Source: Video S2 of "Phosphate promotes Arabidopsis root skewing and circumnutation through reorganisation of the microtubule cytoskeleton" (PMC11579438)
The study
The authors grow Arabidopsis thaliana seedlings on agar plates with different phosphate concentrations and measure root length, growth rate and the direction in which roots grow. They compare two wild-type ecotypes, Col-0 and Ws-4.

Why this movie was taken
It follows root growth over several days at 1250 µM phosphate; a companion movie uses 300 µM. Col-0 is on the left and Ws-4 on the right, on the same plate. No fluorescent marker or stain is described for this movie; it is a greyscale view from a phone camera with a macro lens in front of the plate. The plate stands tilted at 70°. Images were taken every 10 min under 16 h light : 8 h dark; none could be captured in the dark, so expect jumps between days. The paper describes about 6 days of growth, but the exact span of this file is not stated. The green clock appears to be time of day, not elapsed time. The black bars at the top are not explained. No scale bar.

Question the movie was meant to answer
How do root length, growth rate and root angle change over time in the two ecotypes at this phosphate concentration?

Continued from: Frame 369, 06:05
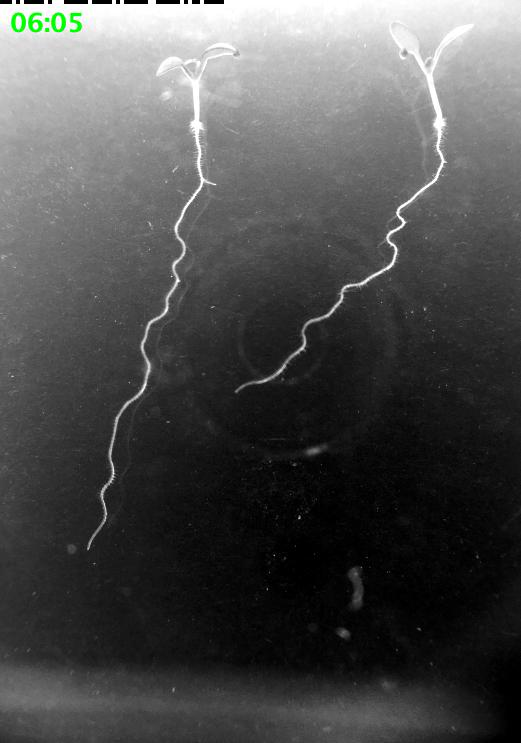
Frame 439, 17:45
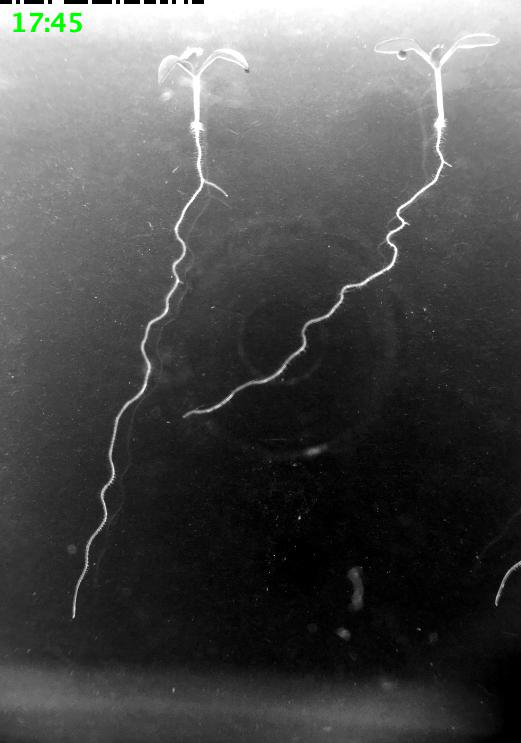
Both seedlings are now building branched root systems. Col-0's lateral root lengthens about two- to threefold and curves from nearly horizontal to obliquely downward, so it is probably gaining its own gravity response. Ws-4's projection on the convex side of its uppermost bend lengthens steadily from morning onward, which confirms a lateral, and another starts more slowly at the bend below. Their later start fits a younger plant. The true leaves enlarge between the cotyledons, most clearly in Col-0.

Ws-4's main tip steepens to about 30–35° off vertical by about 10:00, then turns shallower through the afternoon. Its newest tissue settles at 80–90°, while the very tip still hooks down at about 60°, so gravity sensing persists but no longer sets the root's course, in full light. Its overall drift reaches about 41°. Col-0 makes only a shallow wave, ends near vertical and keeps its 14° drift. A third root, of unstated genotype, enters slanting the same way before curving down, hinting at a shared bias.

Both main roots add about 15% of their length, with Col-0 gaining more in absolute terms. Ws-4's cotyledons flatten by about 10:00, as on the previous morning.

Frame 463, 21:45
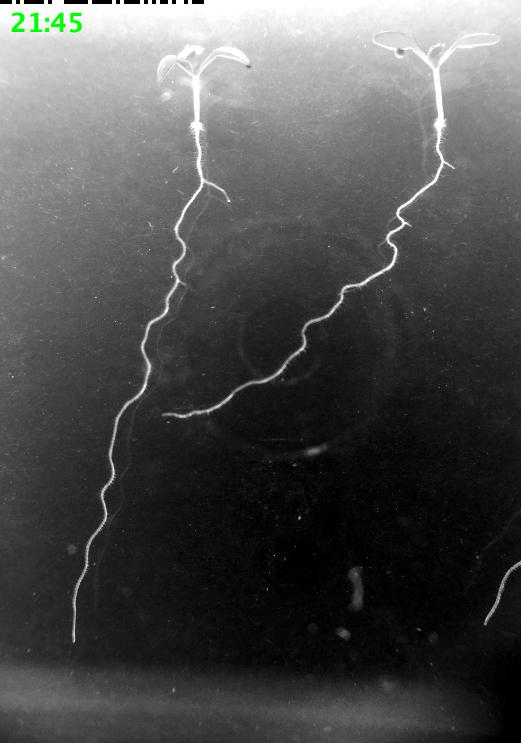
Ws-4's root now grows against gravity's pull. Its tip flattens from about 60° off vertical to horizontal, and in the last hour it even rises very slightly. Lack of correction alone would let it continue obliquely, so its lower flank is probably elongating slightly faster than its upper one, the reverse of a gravitropic response, or the unanchored zone behind the tip is being pushed upward as it lengthens. Handed cell expansion or contact with the agar is probably overriding the columella signal, though tilt out of the plate's plane cannot be seen. Its overall drift reaches about 43°.

Col-0 instead lays down straight, vertical tissue and keeps its drift near 14°, so its flanks are balanced. The third root turns obliquely to the same side as Ws-4 again, adding support for a shared bias.

Both main roots add about 4–5% of their length, again more in absolute terms in Col-0. Col-0's lateral steepens as it lengthens, strengthening the idea that it now responds to gravity, and a short projection on the convex side of a lower Col-0 bend lengthens, probably a second lateral. Both Ws-4 laterals extend a little. Ws-4's cotyledons rise slightly before dark, as on the previous evening.

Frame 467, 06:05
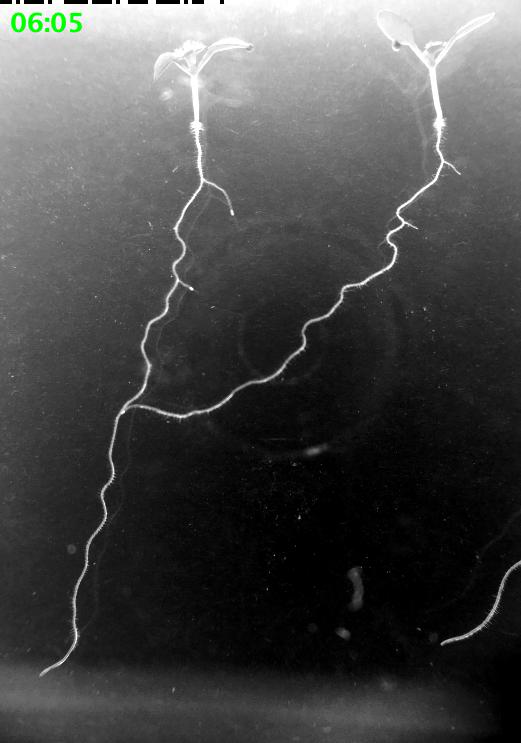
Ws-4's root grows across to Col-0's during the fifth night. From 21:45 its new tissue climbs about 15–20° above horizontal before hooking down to meet the Col-0 root. The climb means that its lower flank became the longer one, against gravity. The hook could be delayed gravitropic correction or a response to touching its neighbour; the dark gap hides which came first. Its drift reaches about 48°.

Col-0 edges just past vertical, then lays down tissue at about 60–65° off, its tip easing to about 50°, and the third root flattens to roughly 70°. All three leaning the same way strengthens the case for a shared bias, and perhaps for steeper skew in darkness.

Both main roots add about 9–10% of their length. In absolute terms that is as much as last night, so neither has slowed, and Ws-4's bright tip can still be made out where it overlies Col-0's root.

Col-0 clearly extends a second lateral, and Ws-4's suspected second lateral is now confirmed by its elongation. Col-0's first lateral steepens further, consistent with a gravity response. Ws-4's cotyledons stand raised again, as on earlier mornings.

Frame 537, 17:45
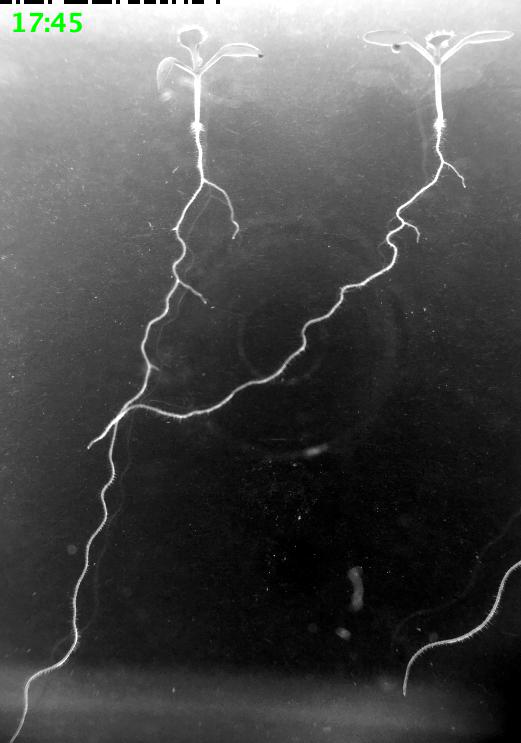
Ws-4's root crosses Col-0's root and continues beyond it, so contact deflects its path without stopping growth. Its tip slides along Col-0's root at an undiminished rate and emerges beyond it between about 09:15 and 09:55, the newly formed stretch swinging sideways into a straight line at 45–50° off vertical. From about 13:30 the tip hooks down, pointing straight down by 14:30–15:05, but this correction does not hold: by about 16:05 the same hooked tissue has been carried back to an oblique line. Tissue that shifts this way is not yet anchored, so the distal root is probably riding over its neighbour, partly free of the agar. Once clear, Ws-4 slows by about a third; it adds roughly 10% of its length, while Col-0 adds at least 12–13% before reaching the lower edge. Contact may have slowed it, or growth toward the camera may be foreshortened.

Col-0 turns from about 50° to near vertical by mid-morning, then leans about 25° again from about 14:00. The third root also steepens, but later, so gravitropism on separate waves suffices, though a daylight cue remains possible.

Laterals of both seedlings lengthen. Ws-4's bend downward, Col-0's first kinks near its tip, and a projection on the convex side of a lower Col-0 bend is probably a third. Col-0's true leaf rises and expands, adding photosynthetic area; Ws-4's cotyledons flatten by about 10:00, continuing their daily rhythm.

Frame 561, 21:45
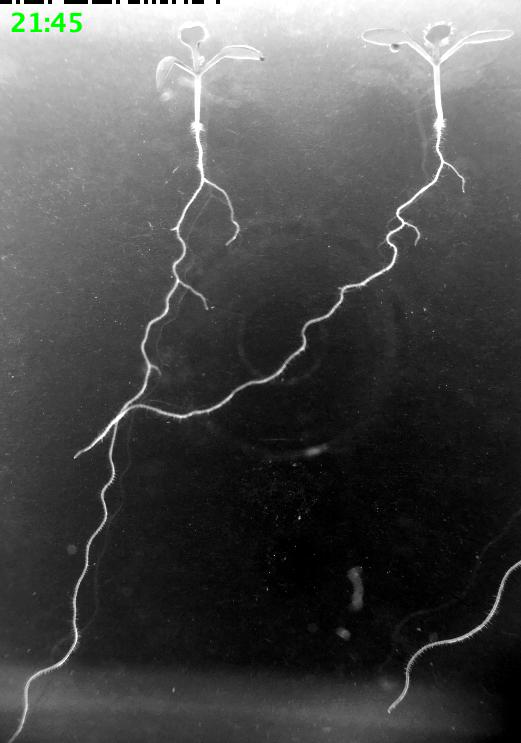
Ws-4's root keeps growing past its crossing with Col-0 but flattens again, from about 40–45° to 60–65° off vertical. Clearing its neighbour has not restored lasting gravitropic correction, so its skew or wave resumes; overall drift stays near 48°. It adds only about 2–3% of its length at a steady pace, versus 4–5% over the same hours yesterday, and less than the third root. Persistent slowing weakens the idea of a brief contact effect, though growth toward the camera could hide length. Col-0's tip has left the view, so its rate can no longer be compared.

Col-0's suspected third lateral is confirmed: it lengthens and curves down. A pointed projection on the convex side of its bend just below the first lateral also enlarges, probably a fourth. Its second lateral steepens, probably by gaining gravity response, while the tips of its first and of Ws-4's second turn toward the main roots' skew side. The third root leans that way too, so the shared bias may extend to laterals.

Ws-4's young leaf rises and looks broader, but its cotyledons barely move, so their evening lift is not seen today.

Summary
Each primary root lengthens at its tip, while older hair-bearing tissue stays fixed. Bends sharpen just behind the tip before hairs anchor them, so the final shape only roughly records past steering. Columella sensing and auxin normally direct growth downward, while agar contact and handed expansion probably compete. Over about 5.5 days, both roots grow through five unimaged nights. On day 1, Ws-4 starts at half Col-0's length, accelerates and begins slanting by late afternoon. On day 2 it waves, reaching vertical near 09:45 and again near 18:35. Thereafter Col-0 keeps returning to vertical, whereas Ws-4 alternates long slants with corrections, reaching vertical around midday on day 4 but leaving it by 14:15. By 21:45 on day 5 its tip is horizontal or slightly rising. Overnight it climbs further, then hooks against Col-0's root; on day 6 it crosses, briefly hooks down, is carried back, and continues more slowly. Col-0's first lateral emerges on day 4 and is clear by the fourth dawn, when Ws-4's first is just visible. Laterals then lengthen, most curving downward, and true leaves expand, so shoot and root systems enlarge together.

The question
Partly answered. Col-0 stays longer throughout: its twofold lead at the start falls to roughly 1.3-fold along the curved paths by 18:25 on day 2 and about 1.2-fold by day 5. Both roots speed up with age, by night as by day. Ws-4 slightly out-grows Col-0 only from the first evening to the second day; from the second night Col-0 adds more, and the absolute gap more than doubles by 21:45 on day 5. Angle differs most: Col-0's collar-to-tip drift stays near 14°, reaching about 17° as it exits, while Ws-4's rises from near zero to about 22°, 37° and 48° (final frame), leaving it less deep. This matches the stronger WS skew known from other work (PMC5286820). From the second night on, Col-0's night-grown stretches lean more (about 23–51°) than its daytime ones (about 7–20°), so light may help hold it vertical. One root per ecotype, unequal starting sizes, no scale bar, dark gaps, the crossing and Col-0's exit prevent firm ecotype conclusions. In the 300 µM companion movie Ws-4 keeps pace with Col-0 in length and drifts only about 18° against about 6°, so skew may be greater here, but with one root each this is only a hint.

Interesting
1. Laterals emerge on the convex side of primary-root bends in both seedlings, at every site seen. In other work bending sets where laterals form rather than how many (PMC4762386), so waving may shape branching. The placement is clear, the cause here uncertain. Bend roots manually while imaging an auxin reporter such as DR5, and compare straight-growing roots.

2. Ws-4's root follows Col-0's at full speed, but slows by about a third once it has crossed, adding 2–3% over the last four hours versus 4–5% in those hours the day before. Its young tissue shifts sideways meanwhile, so loss of contact with the agar, touch, local depletion or signals from the neighbour could be involved, and foreshortening is possible. Confidence is low. Compare crossings with Col-0, Ws-4 and inert fibres, using side-view imaging.

3. Ws-4's cotyledons stand raised at dawn and flatten by mid-morning on several days, sometimes rising before dark. This suggests clock-guided petiole growth or turgor, fairly likely but fading by the last evening. Test under constant light with infrared imaging and in clock mutants, with more Col-0 plants, whose movements were smaller.

